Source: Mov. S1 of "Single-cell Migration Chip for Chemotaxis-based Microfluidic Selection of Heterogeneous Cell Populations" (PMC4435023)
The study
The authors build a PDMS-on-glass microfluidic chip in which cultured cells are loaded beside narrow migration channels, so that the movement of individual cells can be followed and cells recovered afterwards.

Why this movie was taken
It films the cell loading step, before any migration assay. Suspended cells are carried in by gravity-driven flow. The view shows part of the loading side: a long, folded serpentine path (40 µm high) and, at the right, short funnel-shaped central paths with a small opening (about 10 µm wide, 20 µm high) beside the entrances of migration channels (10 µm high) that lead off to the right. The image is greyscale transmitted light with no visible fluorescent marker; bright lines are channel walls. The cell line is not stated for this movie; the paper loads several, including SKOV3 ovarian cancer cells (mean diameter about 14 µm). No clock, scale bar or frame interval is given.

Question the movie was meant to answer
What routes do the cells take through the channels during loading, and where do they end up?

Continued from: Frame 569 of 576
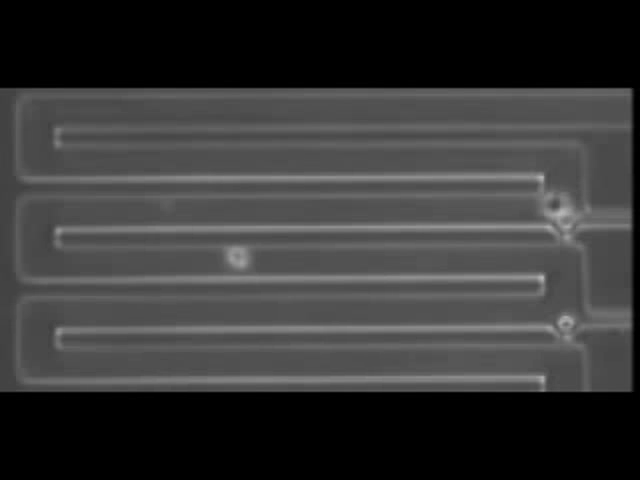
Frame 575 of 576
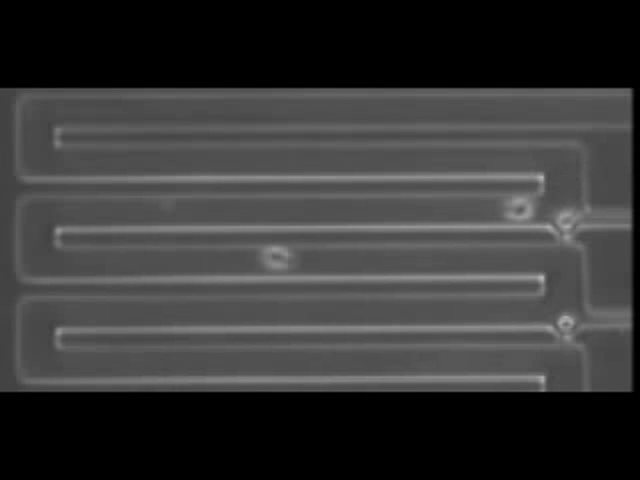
The fourth cell completes its bypass, so the occupied first trap has now diverted three cells out of three. It separates cleanly from the trapped cell and heads back along the serpentine, still round. The brush left no visible adhesion and did not dislodge the captive.

Entering the detour, the fourth cell makes one shorter step as it turns away and then a longer one, both slightly below the third cell's, whereas upstream it covered about 1.7 times as much ground. Its pace is now about two-thirds of what it was before the junction, close to the loss in the two cells before it. Diversion of some fluid past the trapped cell or into the migration channel would explain this. A leak past the captive is favoured because the second cell regained most of its pace beyond the first funnel's outlet, but a shared shift to slower streamlines at the junction could contribute. The third cell's broader, softer ring probably reflects focus or compression.

The movie ends with one cell seated in each visible funnel and no visible entry into a migration channel. Sequential filling is supported, but diversion at the second trap remains untested.

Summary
The chip uses the flow resistance of its two routes to place single cells. Suspended cells stay round and move with the fluid, with no sign of crawling. An open short path appears to draw the arriving cell in; once a cell lodges there, later cells are diverted along the serpentine, as designed in related traps [PMC4661846]. No clock is given, so times are frame numbers.

The first cell is already upstream at frame 1, seats in the first funnel by about frame 136 and stays there to the end. The second passes it at about frames 338–354, follows the detour, reaches the second funnel at frame 515 and is seated by 520. The third and fourth cells also bypass the first trap, by about frames 461 and 573. Both captives hold their positions, probably pressed against their openings by drag while cortex and nucleus resist squeezing through. The first gains only a faint, lasting edge on the migration-channel side, and neither visibly enters a migration channel. At the end, the third cell is still travelling toward the second trap.

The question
Cells follow the upstream channel to a junction, then take the short central path if its funnel is empty or the serpentine if it is occupied. They end up one per funnel, beside a migration channel entrance. For these two traps the movie answers clearly: two captures at empty funnels and three bypasses out of three at the occupied one.

The wider answer is only partial. So few events, with every bypass at one trap, cannot give an efficiency. Diversion at the second trap is untested, and the view covers only part of the chip. Flow resistance is inferred from cell paths, not measured.

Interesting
First, the captured cells do not visibly squeeze through an opening of about 10 µm, the first for over 400 frames. Their stiffness may exceed what this pressure can overcome, although size or early adhesion could contribute. The second looks smaller once seated, but its ring narrowed during capture, so this is weak evidence of size. I am confident they hold, but not why. Raising the pressure stepwise, with actin or lamin disrupted, would test this.

Second, passing cells slow to roughly six- to seven-tenths of their earlier pace in the detour around the occupied trap. Beyond the first funnel's outlet, the second cell returns to about nine-tenths of its pace in the matching passage above that trap. This fits fluid leaking past the captive and rejoining, exposing the captive to shear that could affect later behaviour. Confidence is low to moderate, because the recovery rests on one cell and streamlines or height could contribute. Tracer beads would map the flow.

Third, all three bypassing cells come into contact or near-contact with the captive, yet separate within frames. Adhesion may be too slow or weak under this drag, but they may have passed at different heights. Confidence is low to moderate. Side-view or confocal imaging, slower flow and altered calcium or cadherin would test it.

